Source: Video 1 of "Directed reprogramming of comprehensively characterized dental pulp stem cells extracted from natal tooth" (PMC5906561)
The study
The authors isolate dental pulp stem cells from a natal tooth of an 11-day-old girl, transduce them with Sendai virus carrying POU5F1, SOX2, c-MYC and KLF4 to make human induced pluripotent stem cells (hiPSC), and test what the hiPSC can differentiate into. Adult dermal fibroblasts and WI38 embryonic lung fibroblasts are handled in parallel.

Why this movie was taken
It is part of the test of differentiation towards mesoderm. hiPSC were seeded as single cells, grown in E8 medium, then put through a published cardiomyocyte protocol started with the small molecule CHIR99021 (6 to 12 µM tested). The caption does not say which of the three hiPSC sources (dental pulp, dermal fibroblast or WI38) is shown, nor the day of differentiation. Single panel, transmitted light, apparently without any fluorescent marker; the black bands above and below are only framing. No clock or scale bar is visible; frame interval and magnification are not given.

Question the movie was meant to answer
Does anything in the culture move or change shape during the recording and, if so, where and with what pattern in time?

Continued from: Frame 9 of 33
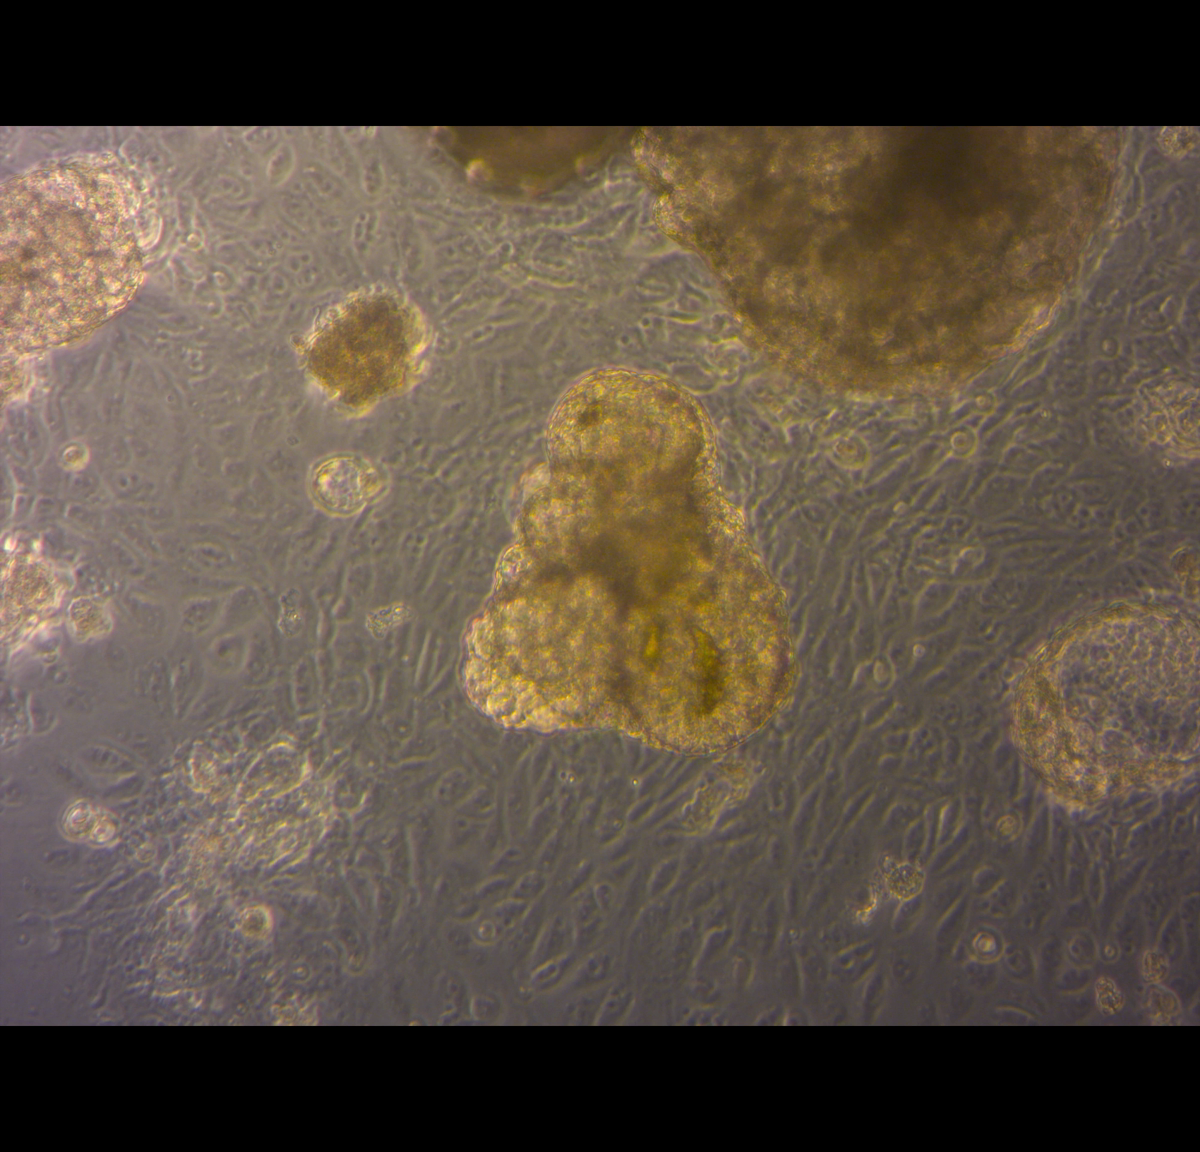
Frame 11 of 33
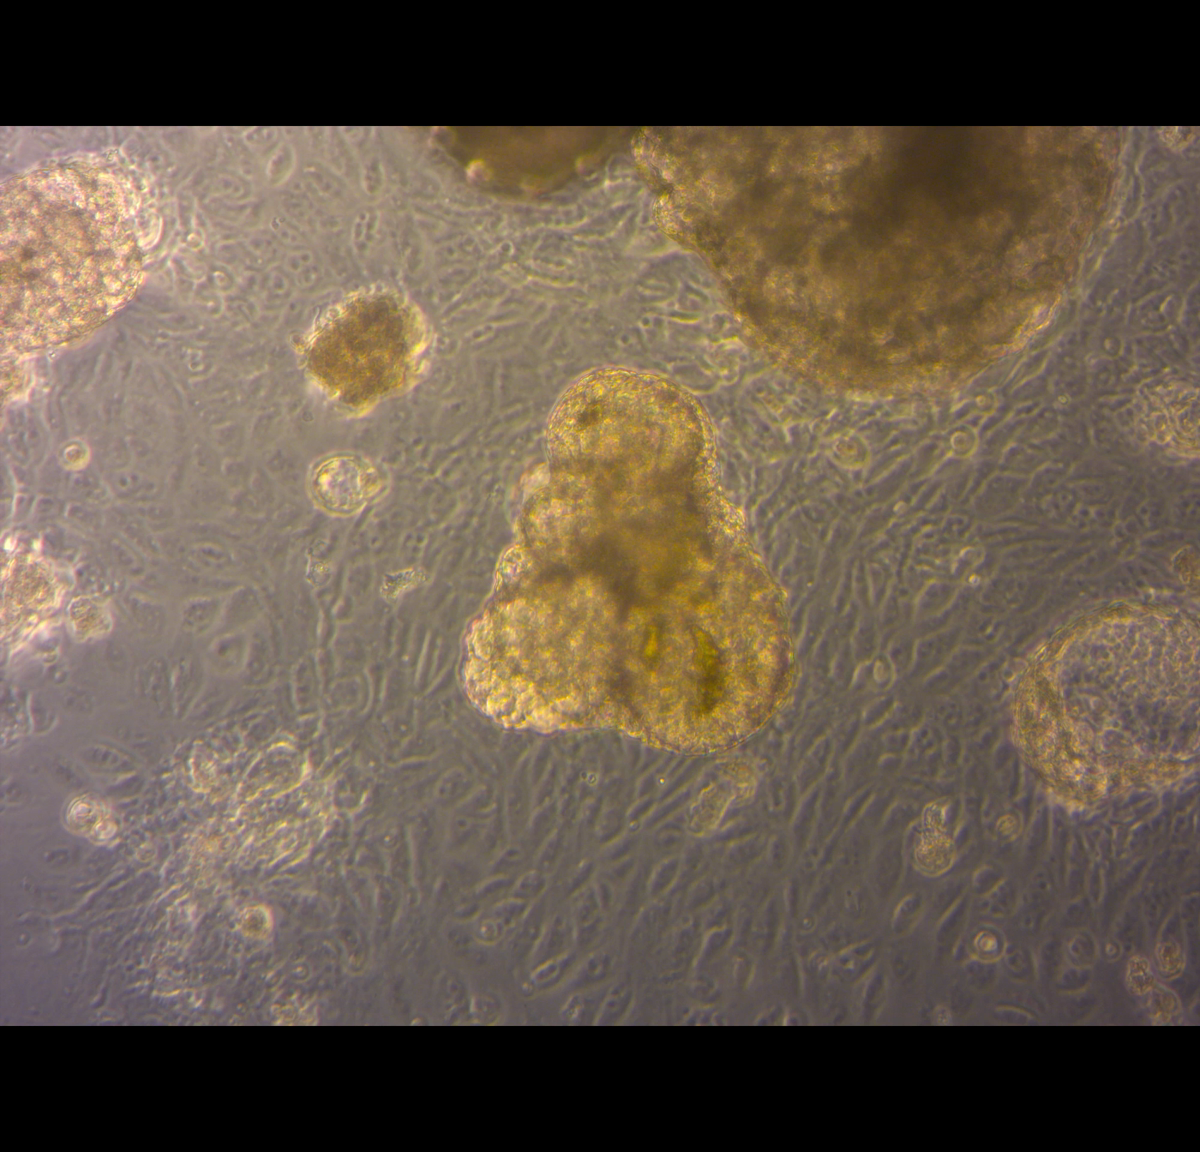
The three-lobed aggregate is still, but it is holding its deformed shape and not resting. Its lower-left lobe remains lifted, the junction remains displaced and the upper lobe remains raised, with only slight easing. A single cardiac twitch hardly dwells at its peak: in isolated human iPSC-derived cardiomyocytes the fully contracted phase lasted at most about 30 ms (PMC3984432). Either this tissue keeps its tension for longer, or the frames happen to fall at nearly the same phase of successive beats; the recording cannot say which. The thin-centred aggregate stays quiet.

The loose material behaves as unattached cells in moving medium. The clump with the rounded body, which entered from below, turns over as it advances, its trailing tail folding beside the body and a knob coming to project from the other side. Tumbling fits fluid shear near the sheet better than crawling, and the spindle cells beneath it stay put. The direction is not uniform: the ragged pair upstream of the aggregate veers steeply along its flank, while specks under it run nearly parallel to its lower edge, so the thick tissue probably deflects the flow around itself.

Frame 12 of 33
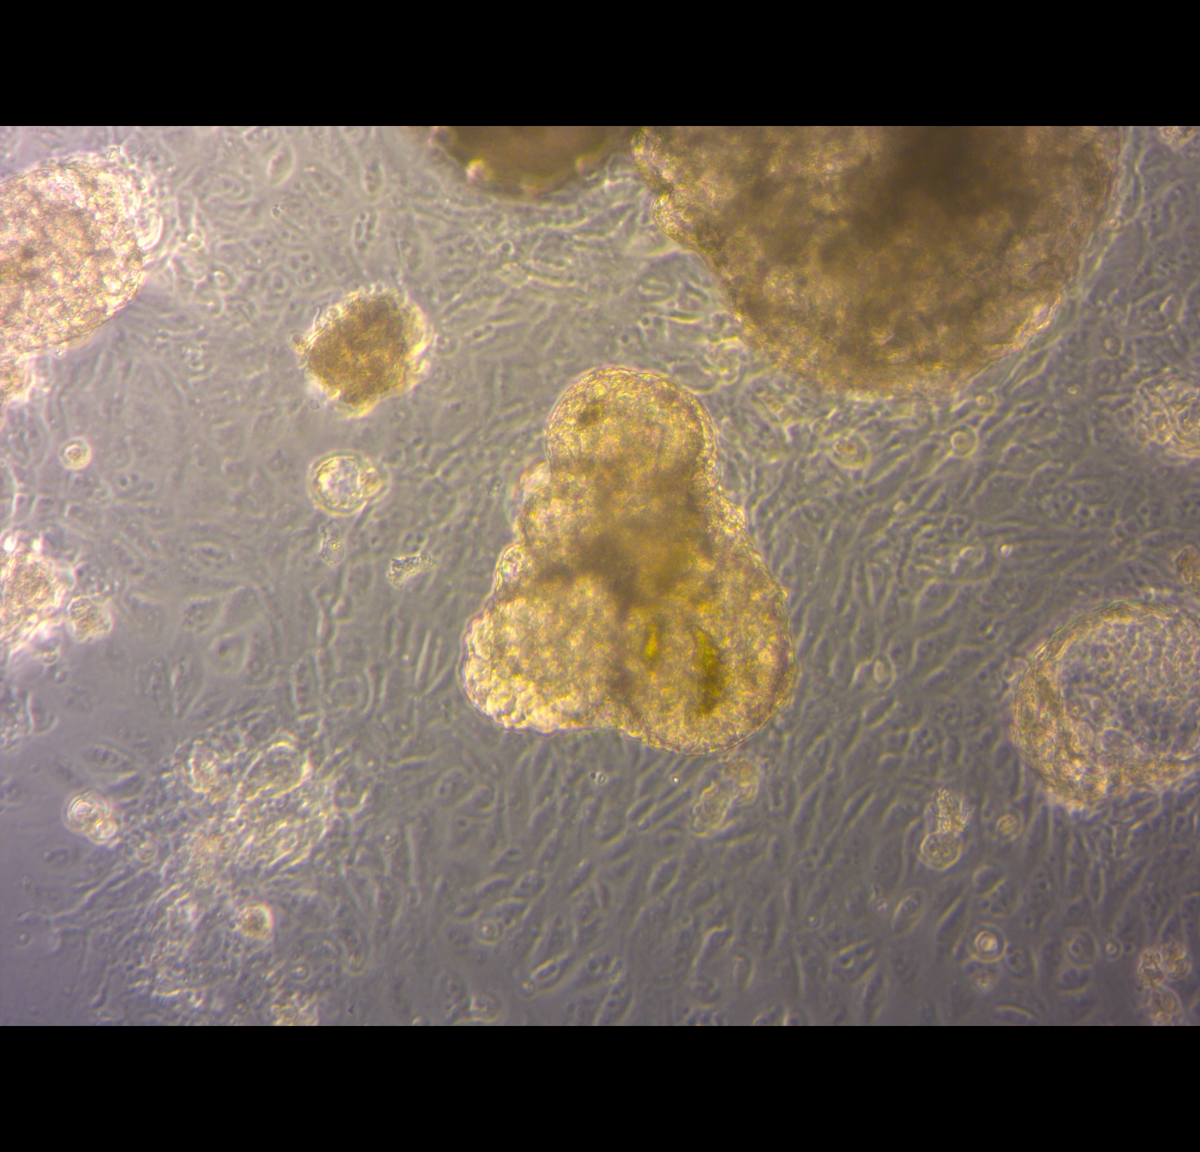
The three-lobed aggregate continues to hold its deformed shape: the lower-left lobe is still lifted, the junction between the lobes still displaced toward it and the upper lobe still raised. No new contraction begins and none ends. The whole field has brightened, which makes the cleft look crisper without moving it. The hold still fits either sustained tension or frames that keep catching a similar phase of repeated beats, and it also allows a passive mass that has shifted and stayed there. The compact cluster and its ring-like neighbour stay anchored to the sheet.

The medium keeps carrying unattached cells. The two clumps beside the aggregate still rise steeply along its flank, the farther one covering more distance and the nearer one less. Drag close to the thick tissue could slow the nearer clump, although a lower height above the sheet or a passing contact with cells would do the same. The clump with the rounded body keeps turning, its granular upper part moving ahead while its body advances less, as a loose, linked group of cells would do in uneven flow.

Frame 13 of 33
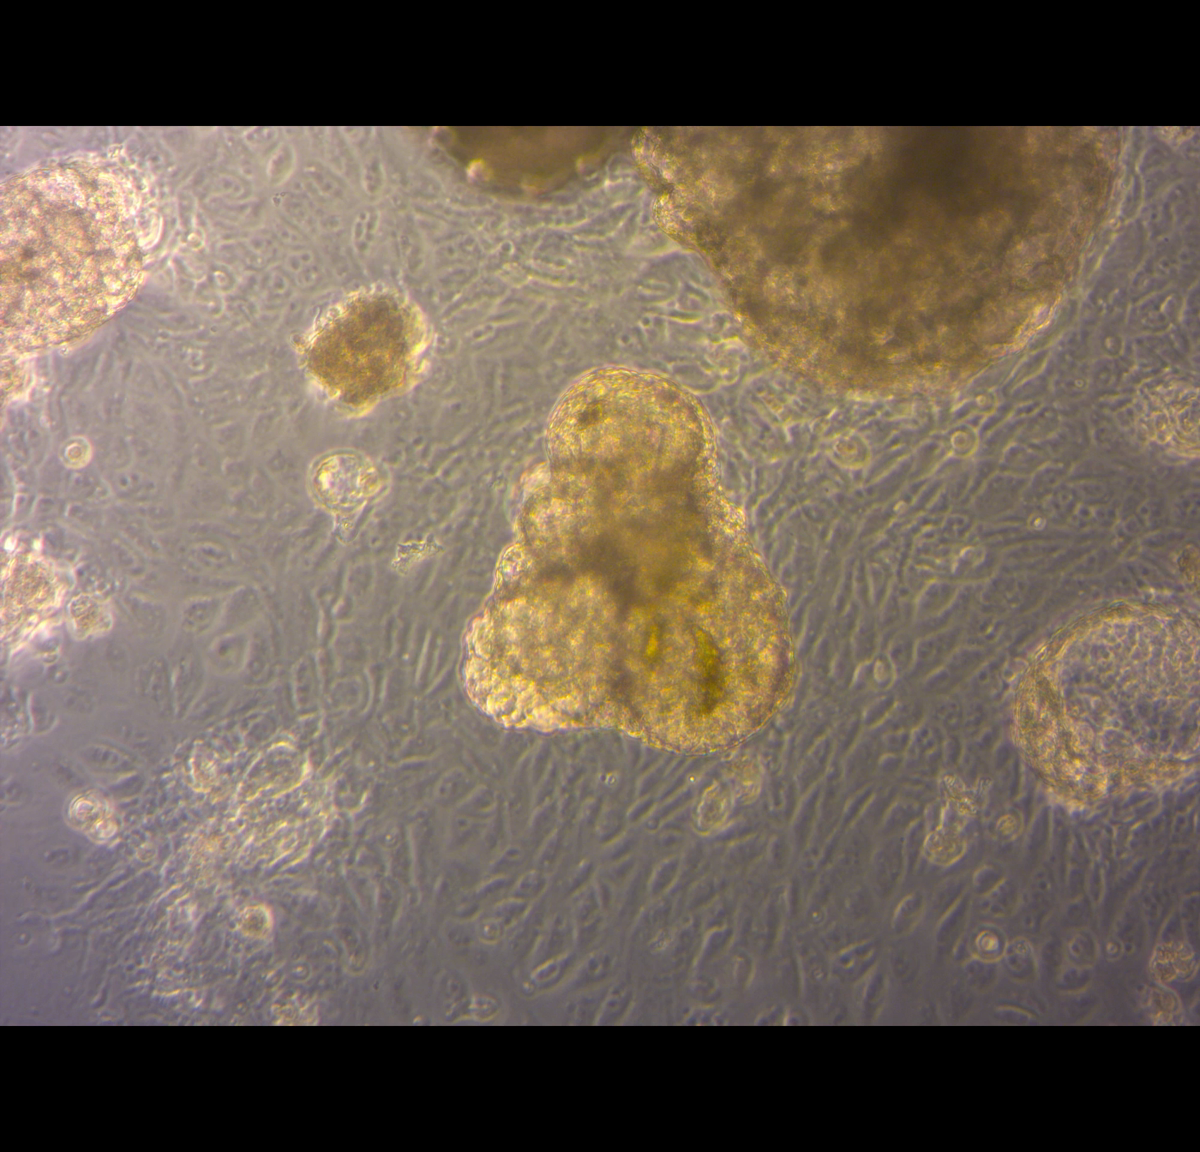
The three-lobed aggregate still holds its deformed shape, now for a fifth successive frame. If anything the lower-left lobe and the waist beside it are drawn in slightly more than one or two frames ago, so the mass has not settled quietly back toward rest. Without a frame interval, a long-held contraction and repeated beats sampled at nearly the same phase cannot be told apart. The thin-centred aggregate's rim holds as before.

The medium is pulling the clump with the rounded body apart as well as turning it. Its body edges forward, while its far end moves farther and opens into two prongs, leaving a thinner neck between. Loosely joined cells or strands of matrix would stretch this way if the upper end sits in faster fluid. I would not read the prongs as crawling protrusions, because unattached specks move the same general way.

The farther flank clump has now reached the underside of the ring-like neighbour, which barely moves. It could pass over, deflect or stick there.

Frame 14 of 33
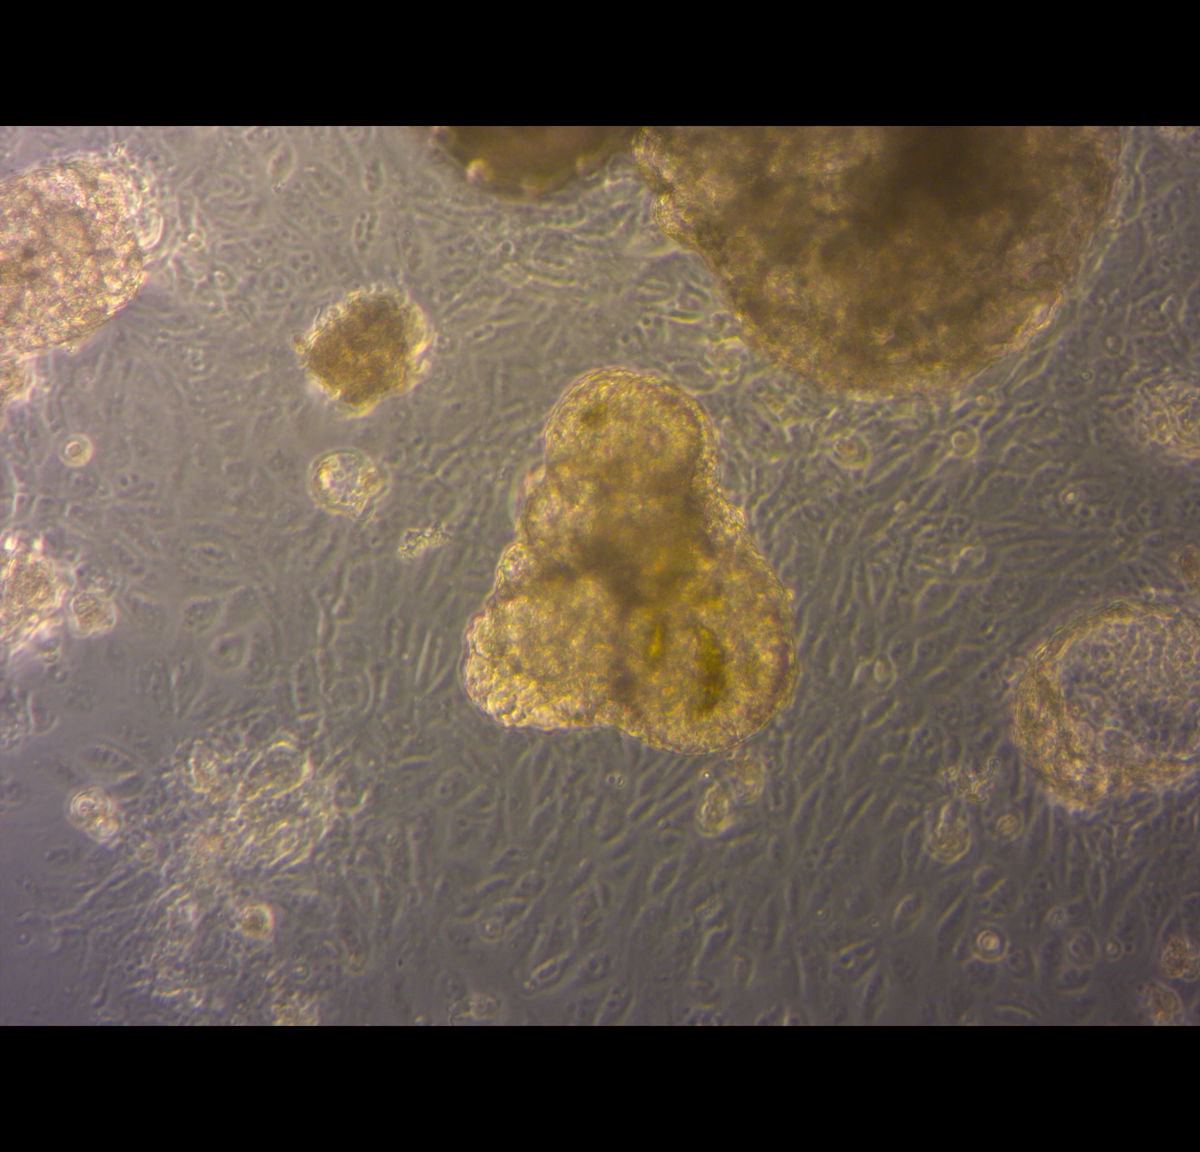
The three-lobed aggregate changes shape after its long hold, and the change is a partial undoing and not a fresh deformation from rest. The upper lobe comes back down and slides sideways, its base spreads into the middle lobe so that the notch and shaded border there fade, and the right flank moves out again. The lower-left lobe, however, stays lifted and the waist beside it stays drawn in. This is the same partial shape the aggregate took at the start of its two earlier movements. The upper lobe may be relaxing before the lower one, or, if beats run faster than the frames, this frame may catch an earlier phase of another beat. A return to a shape already seen is what tissue shortening along fixed paths would give. Neighbouring clusters and spindle cells hold still.

The farther flank clump now overlaps the lower edge of the ring-like neighbour, which hardly yields, so it is probably passing over or around it and not sticking. The other clumps keep drifting, and the prongs of the clump with the rounded body fold into a looser tuft, as fits debris being tumbled by the medium.

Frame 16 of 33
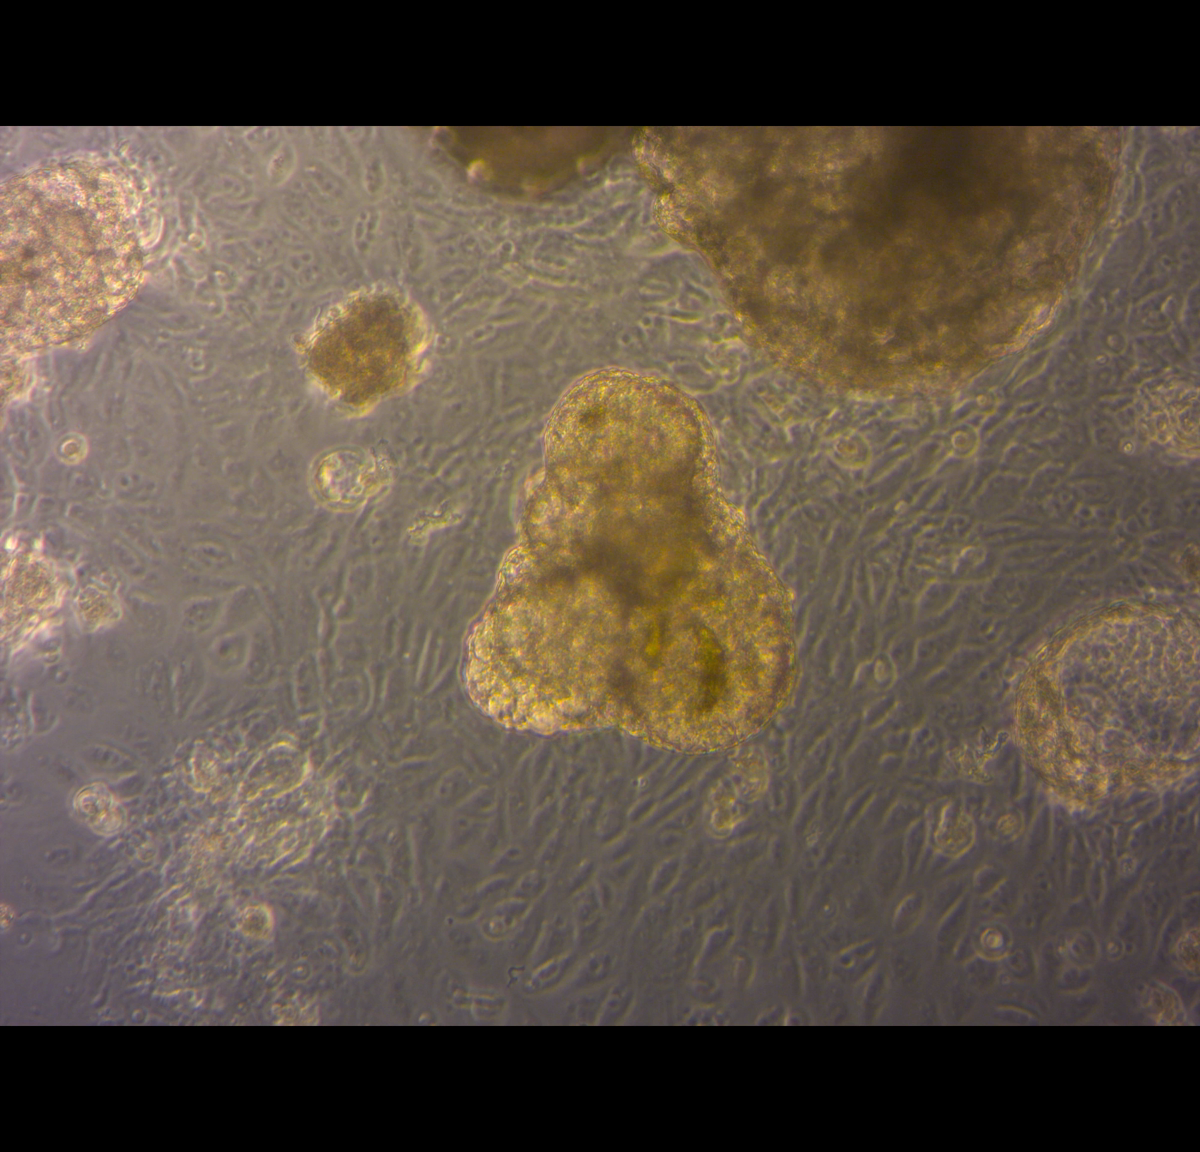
The three-lobed aggregate now returns fully to its resting shape, completing a second deform-and-return movement. In one step the lower-left lobe settles down, the waist moves back out, the junction and the cleft slide back to their places and the upper lobe regains its round outline and shaded border; the aggregate then holds still. Every lobe takes part, each retracing its own path, which relaxation of coupled contractile cells explains well and steady fluid drag does not. An elastic mass rocking on its base would also return, but its lobes would not be expected to move against one another. Two movements of unequal length do not yet give a rhythm.

The farther flank clump has passed around or over the ring-like neighbour: its granular material now lies along the side facing the aggregate, while the neighbour creeps only slightly. The nearer flank clump moves up and draws out into a narrow strand, as loosely joined cells in sheared medium would.

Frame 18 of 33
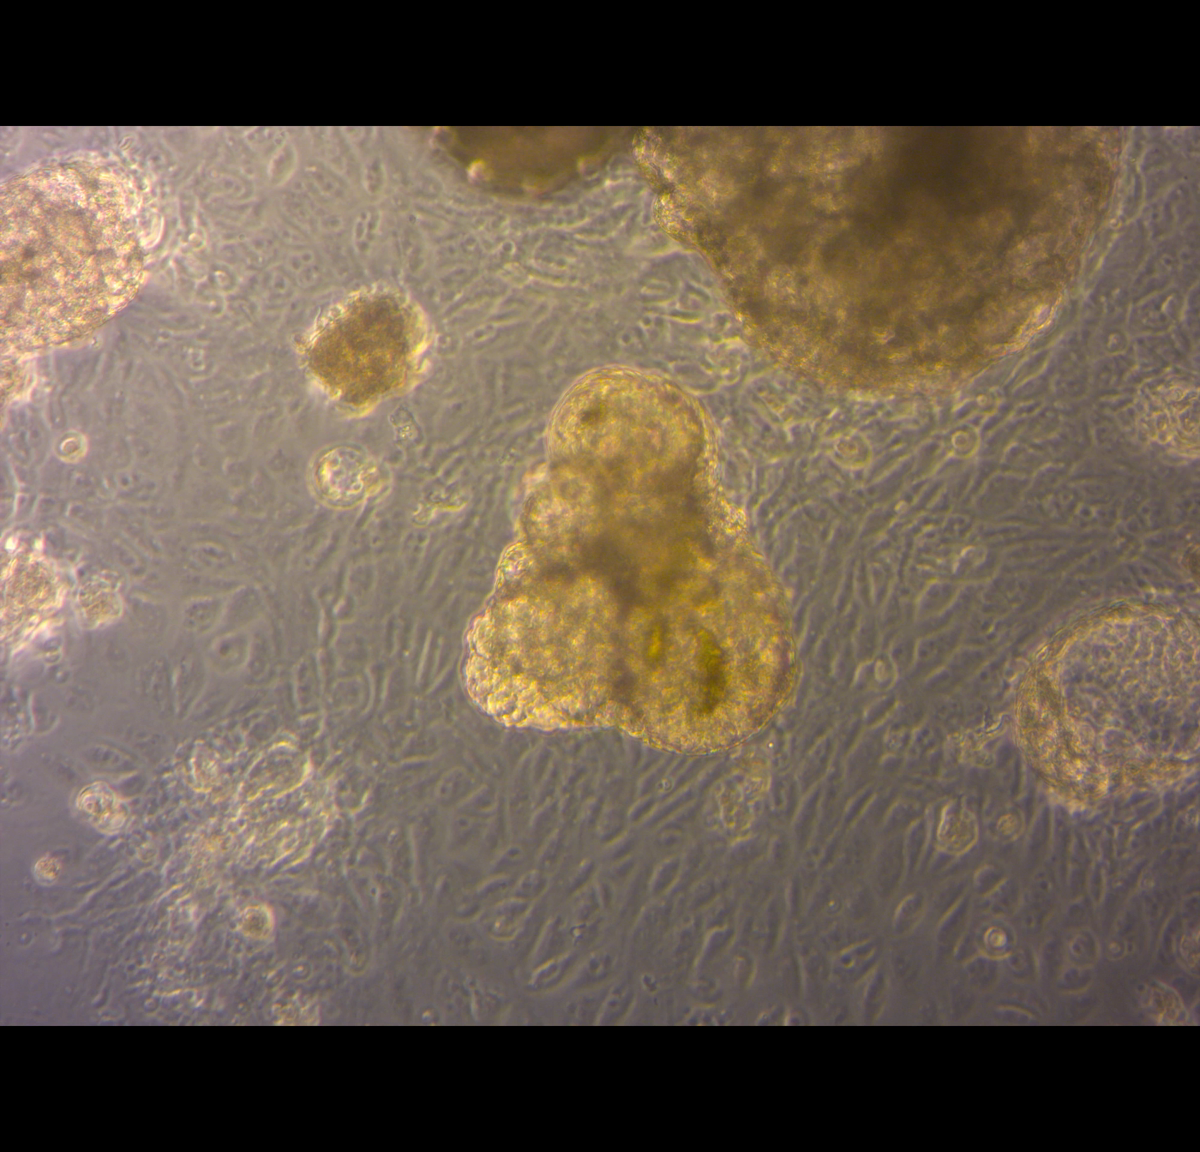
The three-lobed aggregate deforms for a third time, after a slight rise of the upper lobe alone in the step before. Almost everything happens in the last step: the underside of the lower-left lobe lifts, the waist draws in, the junction between the lobes shifts toward the lower-left lobe, and the upper lobe slides sideways as the notch above the middle lobe sharpens. This closely resembles the partial shape that opened the earlier movements. A recurring pattern in the same mass is what coupled contractile cells would give, because they shorten along fixed paths. It has not yet returned. The compact cluster and the sheet stay fixed, and the field has brightened, so I give the cleft's tone no weight.

The farther flank clump has come clear of the ring-like neighbour and now lies between it and the compact cluster, confirming that it did not stick. A rounded cell from the left edge takes a similar slanting course, while the clump beneath the aggregate turns and loses its distinct rounded body, which fits unattached cells tumbling in moving medium. The ring-like neighbour itself creeps very slowly the same way.

